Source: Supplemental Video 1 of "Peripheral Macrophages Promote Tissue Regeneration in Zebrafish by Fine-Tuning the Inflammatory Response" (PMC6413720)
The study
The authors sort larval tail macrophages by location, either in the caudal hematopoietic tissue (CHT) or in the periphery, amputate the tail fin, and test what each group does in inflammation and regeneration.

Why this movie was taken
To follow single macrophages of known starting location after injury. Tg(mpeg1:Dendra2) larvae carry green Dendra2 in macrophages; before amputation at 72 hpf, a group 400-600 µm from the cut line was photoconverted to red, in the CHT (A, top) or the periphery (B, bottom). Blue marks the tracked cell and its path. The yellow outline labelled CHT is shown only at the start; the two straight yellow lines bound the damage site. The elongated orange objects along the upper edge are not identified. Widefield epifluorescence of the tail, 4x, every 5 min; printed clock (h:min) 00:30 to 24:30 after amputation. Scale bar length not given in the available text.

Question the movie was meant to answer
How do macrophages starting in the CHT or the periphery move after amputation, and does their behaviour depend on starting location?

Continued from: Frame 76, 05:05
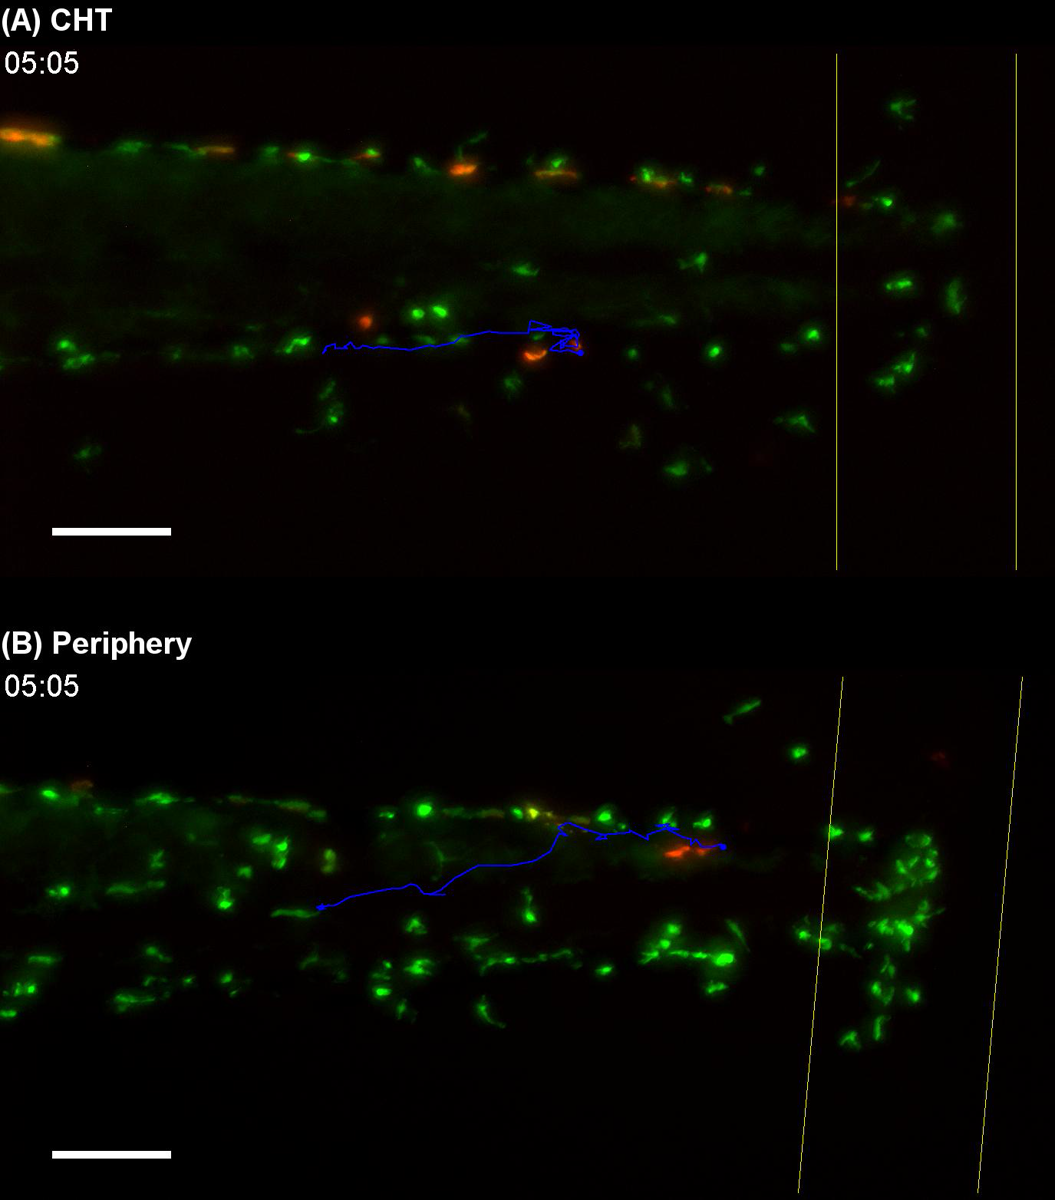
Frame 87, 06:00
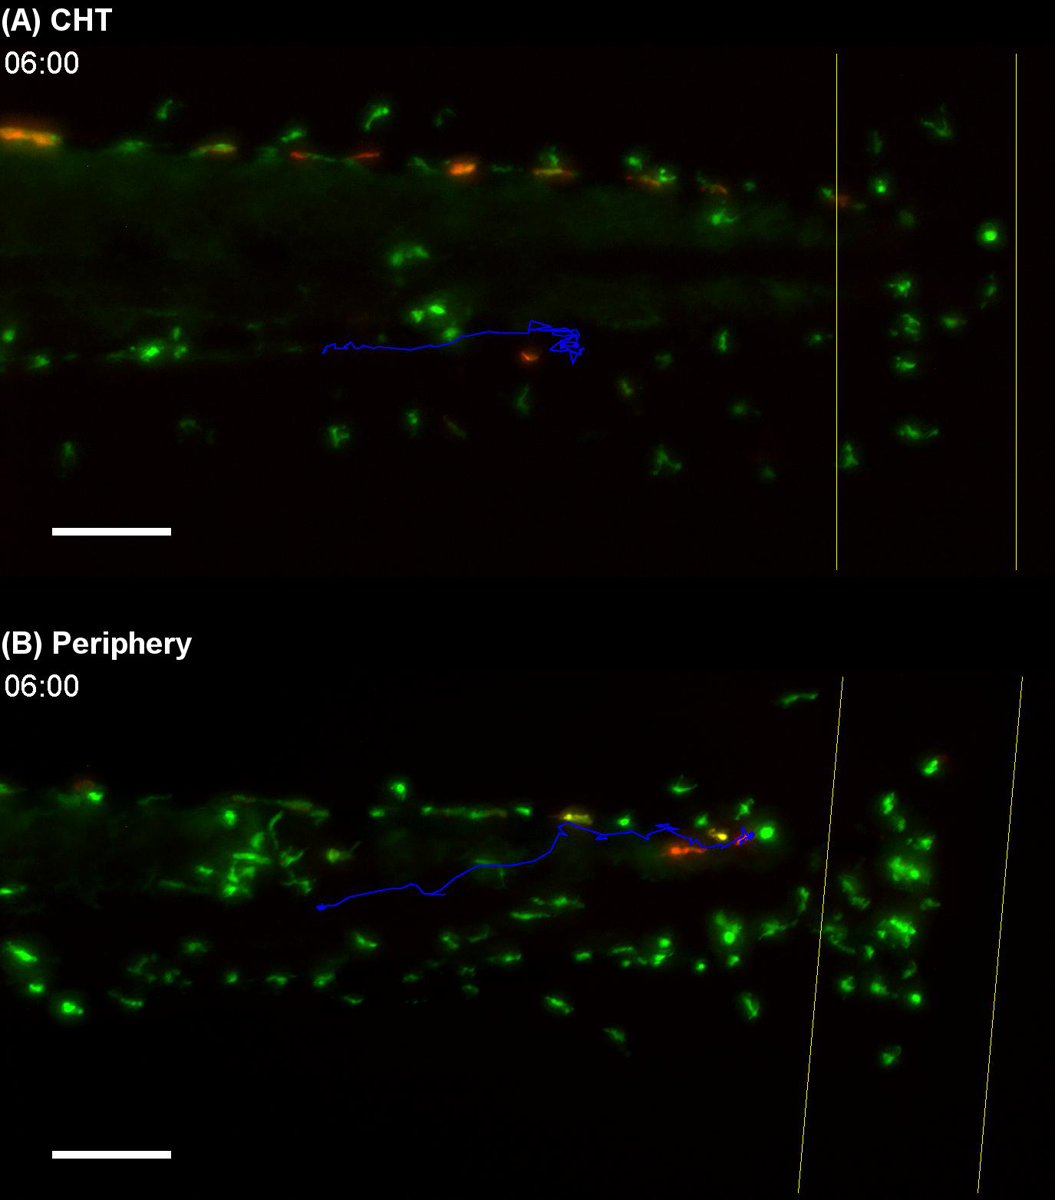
Attraction continues, but neither tracked macrophage gains much ground. The tracked peripheral cell edges toward the border with small dorsal and ventral turns. A rounded, unconverted macrophage from the dorsal row comes alongside by about 05:40, overlaps it near 05:50 and leads by 06:00, so the tissue is passable and the slowness is probably the cell's own state. A compact spot of mixed Dendra2 appears just behind it by 05:55, separate from both converted cells. Another mixed macrophage is moving up the dorsal row behind, so the spot is probably a partly converted cell coming into view, though uptake of converted material is possible. The converted neighbour changes shape but stays put.

The ventral bright group peaks around 05:25-05:30, then breaks into cells spread up to the border, suggesting a temporary gathering point, perhaps around debris. Inside the damage zone the dense band loosens and spreads dorsally, so retained cells remain mobile. One dorsal fin-fold macrophage crosses the border by 05:30; another touches it by 05:50, then draws back.

In the CHT larva, the tracked cell's knot tightens; the immobile crescent shrinks and dims further, and the converted cell left near the starting place is lost from view after 05:15. Other macrophages nevertheless reach the cut and enter ventrally, so its stall is not shared by the whole larva.

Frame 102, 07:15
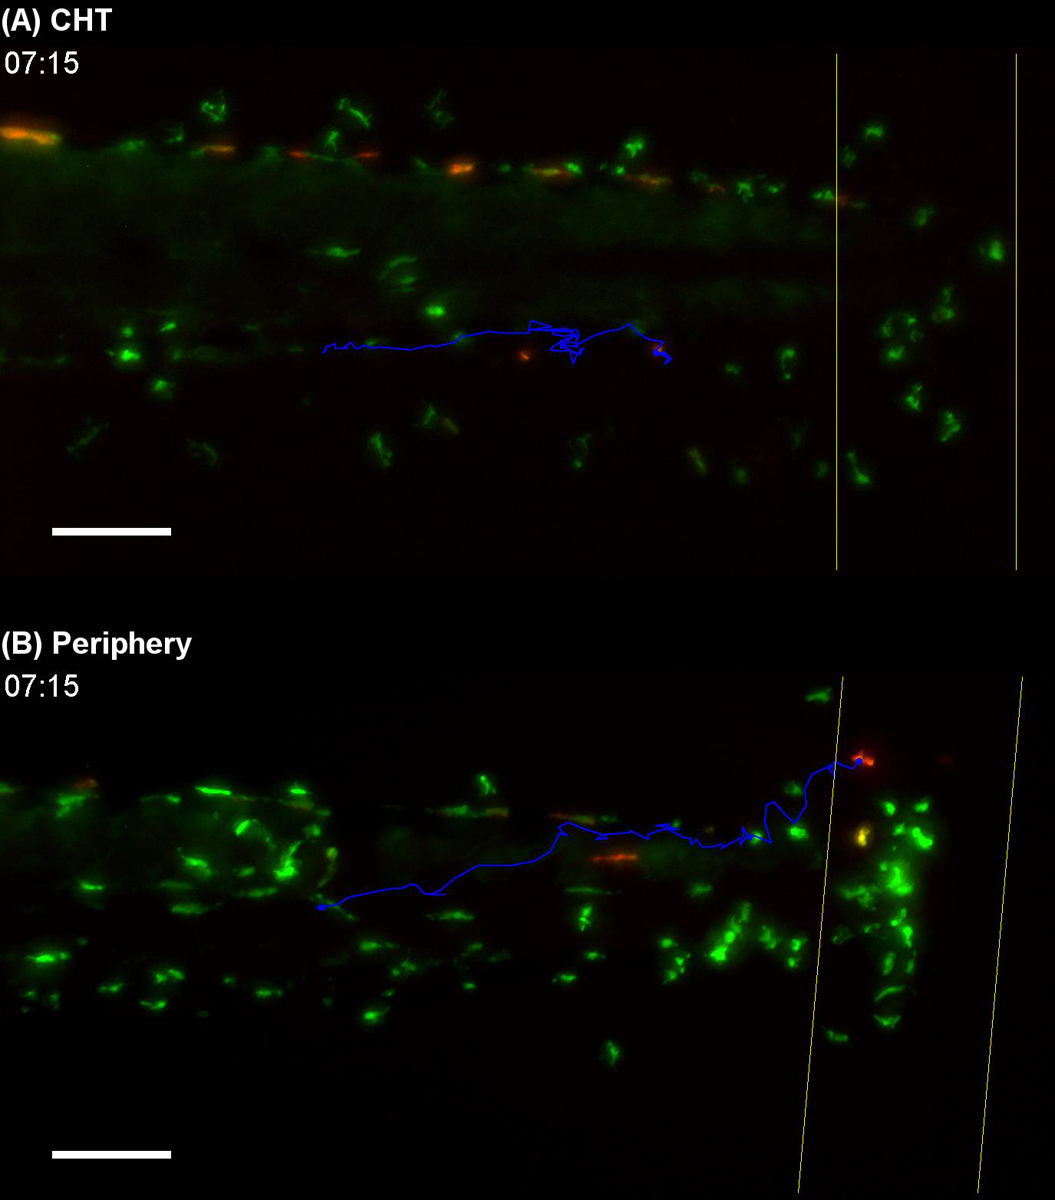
Both tracked macrophages break out of their stalls within the same hour, and the peripheral one reaches the wound. It swings dorsally, makes a brief ventral dip around 06:25-06:40, then runs to the border by 06:50. It lingers there and is inside by 07:15, dorsal to the dense band, so entry does not require joining that crowd.

The mixed signal behind it is now clearly a separate macrophage carrying both Dendra2 forms. This cell trails the tracked one to the border, then enters more ventrally beside the band. The converted neighbour instead moves away from the wound after about 06:25, so even cells close together read or obey the attractant differently.

The CHT cell leaves its knot by 06:10, advances, then turns ventrally and begins another small knot. Its release comes without any visible change in the cells around it, so an internal switch, a contact ending or a shift in attractant are all possible.

In the periphery larva, the band tightens along the cut and the ventral group reassembles short of the border, pointing to a recurrent gathering site.

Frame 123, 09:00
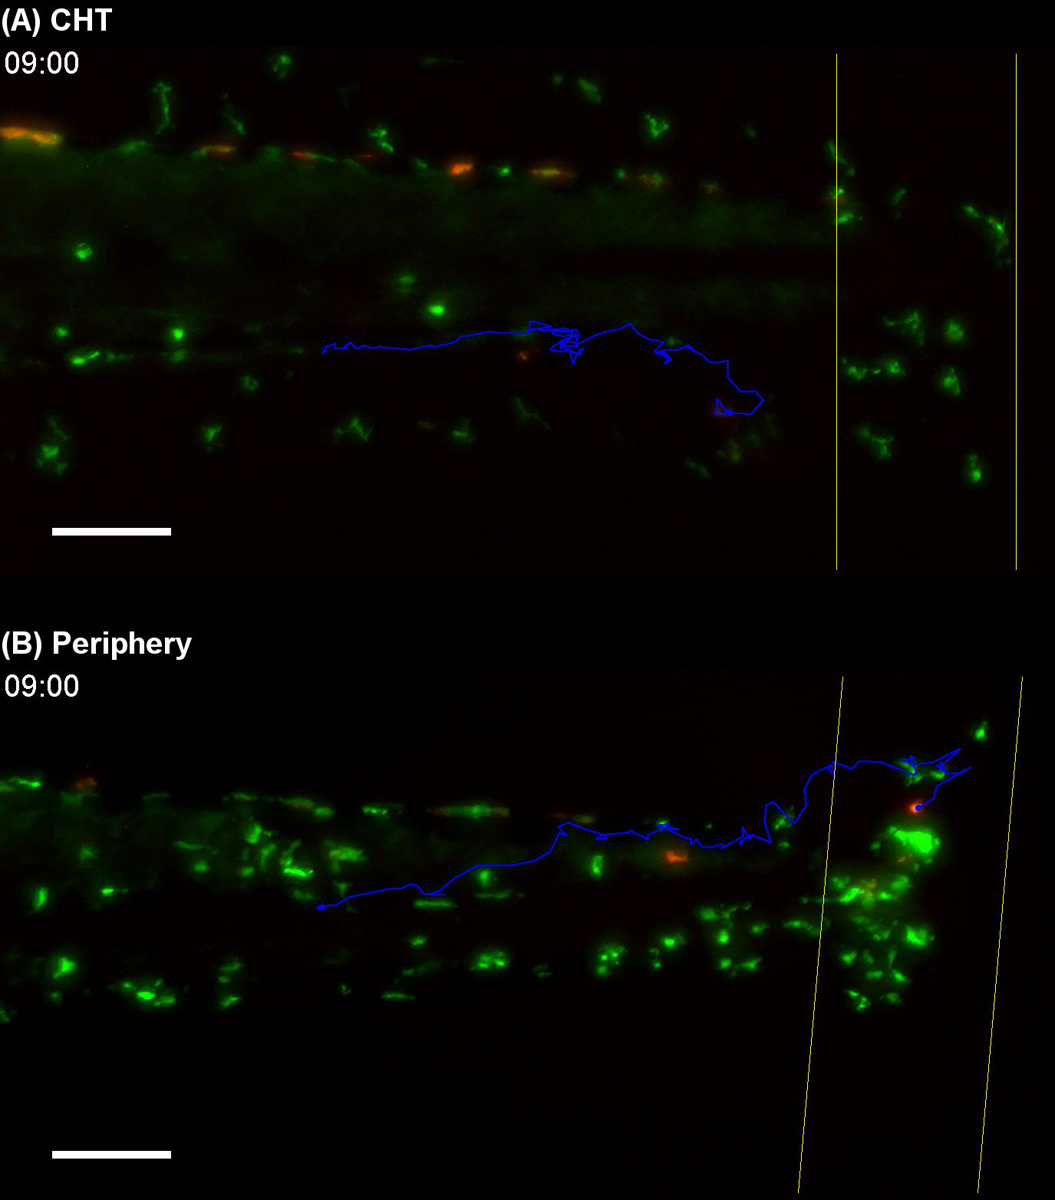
Both tracked macrophages now reverse course, one inside the wound and one before reaching it. The peripheral cell pauses around 07:50, pushes toward the cut and slips back more than once, comes closest to it at about 08:35, then moves ventrally to the edge of the dense macrophage group by 09:00. It is probably patrolling the wound, where gradients may be shallow; cues from the group or debris could draw it there.

The CHT cell lingers briefly, then migrates out of the niche into the ventral fin fold until about 08:25, when it turns back short of the border. Leaving the niche therefore does not guarantee arrival.

The converted peripheral neighbour advances again between about 07:50 and 08:40, so its earlier retreat was temporary.

The periphery larva's ventral group briefly compacts, then strings out into the damage zone by 08:40. A second mixed-Dendra2 macrophage, which had followed along the dorsal row, crosses the border by about 08:25. Retained cells now fill the zone back toward the border and form a bright dorsal clump. The CHT larva's wound cells remain sparse and scattered.

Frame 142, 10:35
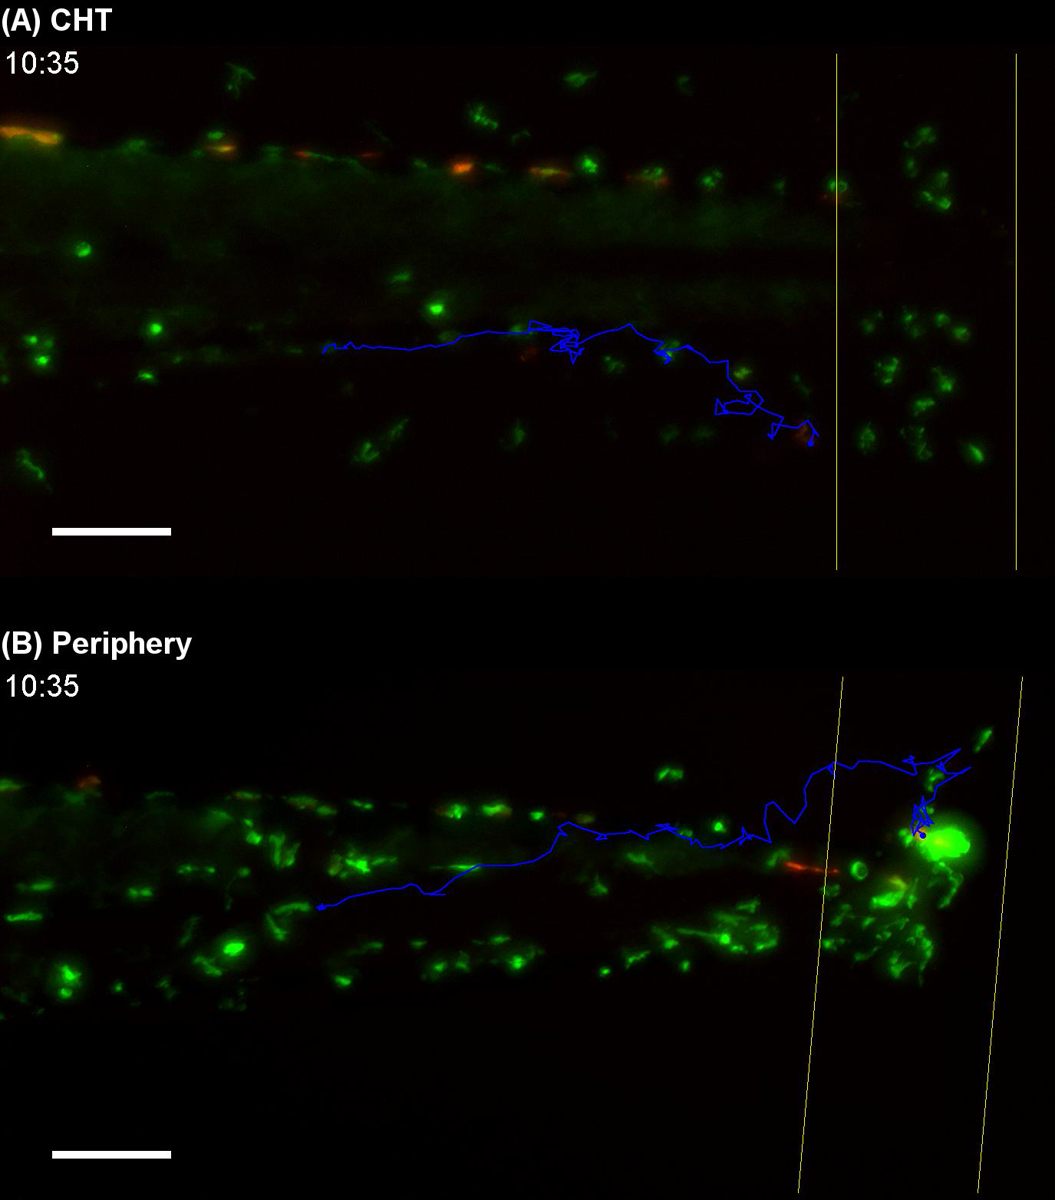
The two tracked macrophages now show opposite behaviours: one resumes its approach, the other is held at the wound. The CHT cell lingers until about 09:30, then migrates ventrally and toward the wound, stalling in small zigzags just short of the border by 10:20. Its reversal at 08:25 was therefore a pause, not a loss of response.

The peripheral cell reaches the bright dorsal clump by about 09:15 and then winds a tight knot along its flank, suggesting local adhesion or cues, perhaps debris, dominate over the wider gradient. The clump rounds up and brightens, probably from macrophages packing or rounding together, though glare hides individual cells. A mixed-Dendra2 macrophage sits against its ventral side.

The converted peripheral neighbour slips back until 09:15, then advances and stretches across the border by 10:35, several hours behind the tracked cell. Cells from one site thus arrive on very different schedules. Unconverted ventral macrophages regroup short of the border again, strengthening the recurrent-gathering idea. The CHT larva's wound population stays loose.

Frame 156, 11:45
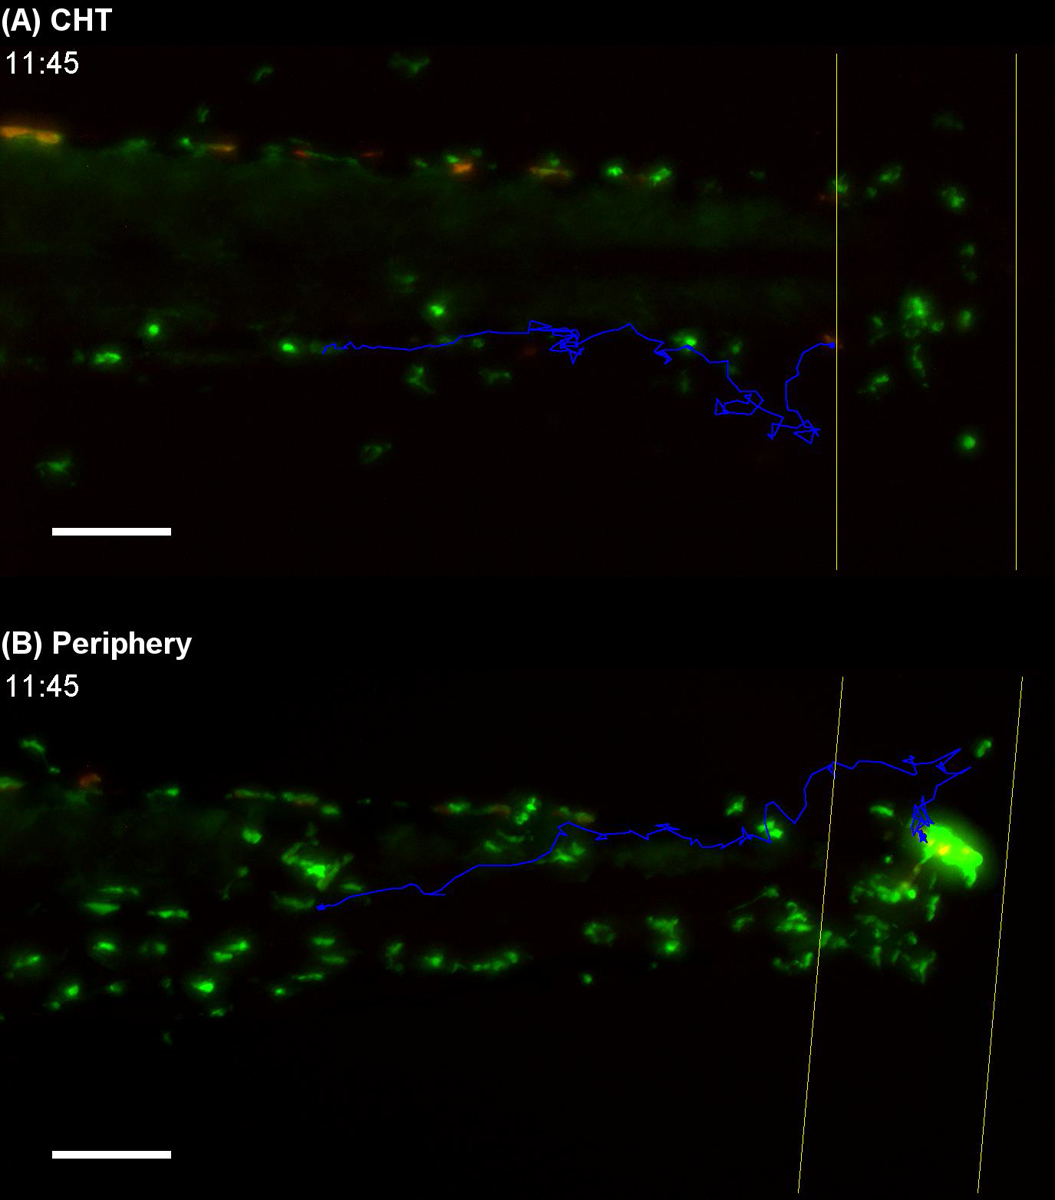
The CHT macrophage reaches the wound border at last, about four and a half hours after the tracked peripheral cell crossed it. It keeps zigzagging just short of the border until about 11:10, then runs dorsally along it and turns in, touching it by 11:45. Over the same period, scattered macrophages in that larva's damage zone draw together into a small clump at the level it is heading for. Both may be following a new local cue, such as debris or signals from gathered cells; the timing alone cannot show that.

In the periphery larva, the tracked cell stays at the flank of the bright clump, which lengthens along the cut, so retention there is lasting. Its converted neighbour clears the border by 11:10, stretches out, runs toward the clump and is no longer distinct by 11:35. Mixed signal now lies within and beside the clump, so it has probably joined, though overlap or the earlier mixed-Dendra2 cells could contribute. The ventral group files across the border, then loosens, with cells still straddling it.

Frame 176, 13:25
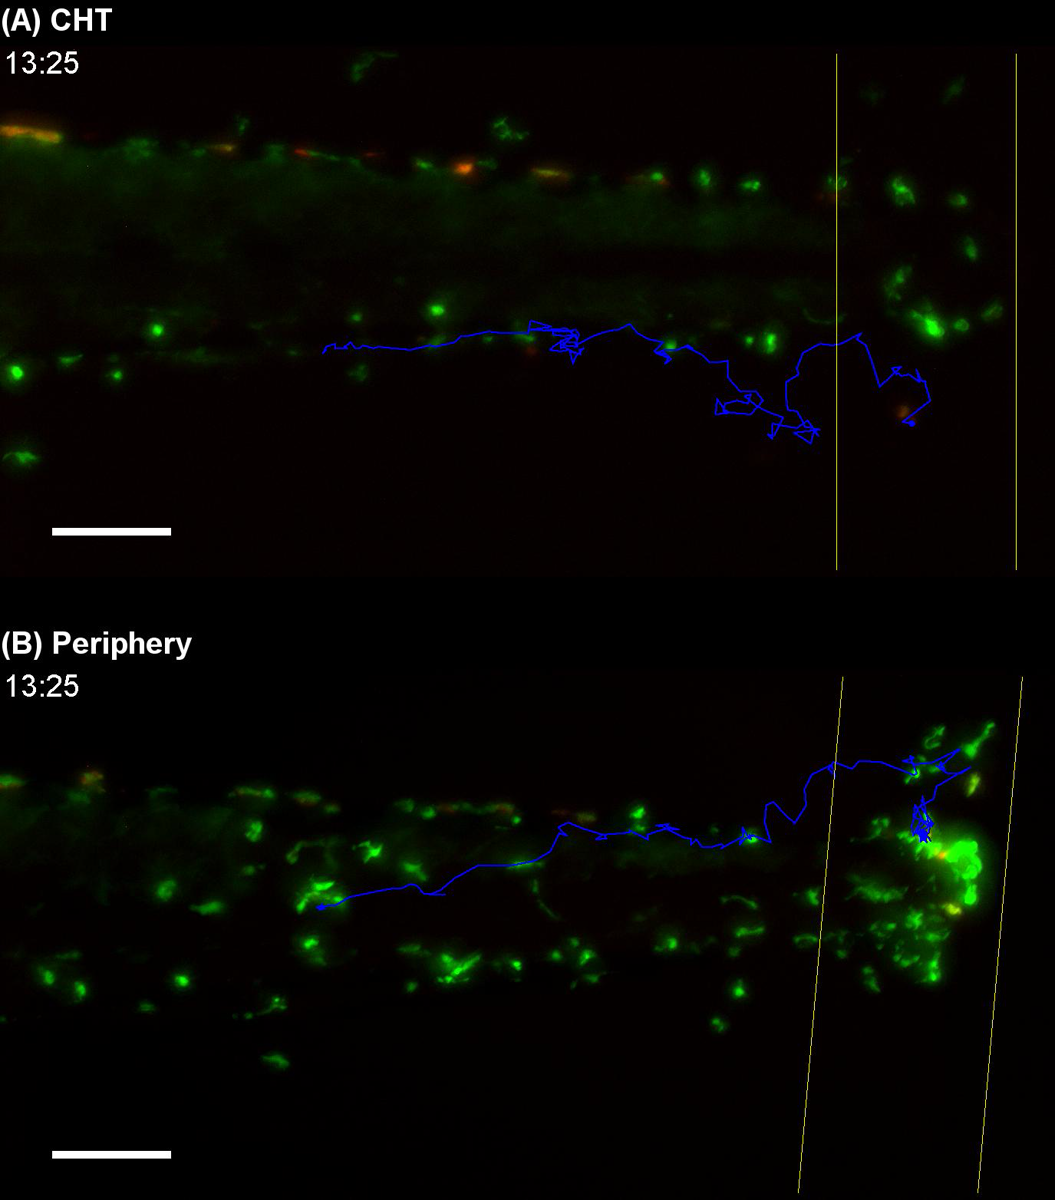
The CHT macrophage now enters the wound, but keeps moving instead of settling. It crosses the border by 12:00, then bends ventrally and skirts the loose macrophage clump between about 12:20 and 12:50. By 13:25 it has curled further ventrally and back from the cut. My suggestion that it was heading to join that clump is therefore not supported. It is probably patrolling a shallow gradient, as the peripheral cell did after entering. The clump itself loosens and re-forms nearer the cut, so any cue there seems weak or short-lived.

The tracked peripheral cell stays in its knot beside the bright clump, now for about four hours. Some clump contact is reversible, however: the mass becomes less glaring and lobed, and mixed-Dendra2 macrophages become distinct on its dorsal and ventral sides by 13:10. These may be cells leaving it, perhaps including the converted neighbour, though identity is uncertain. Other macrophages arrive through the dorsal fin fold and spread along the cut, while ventral cells accumulate inside the zone, so recruitment continues beyond 13 hours.

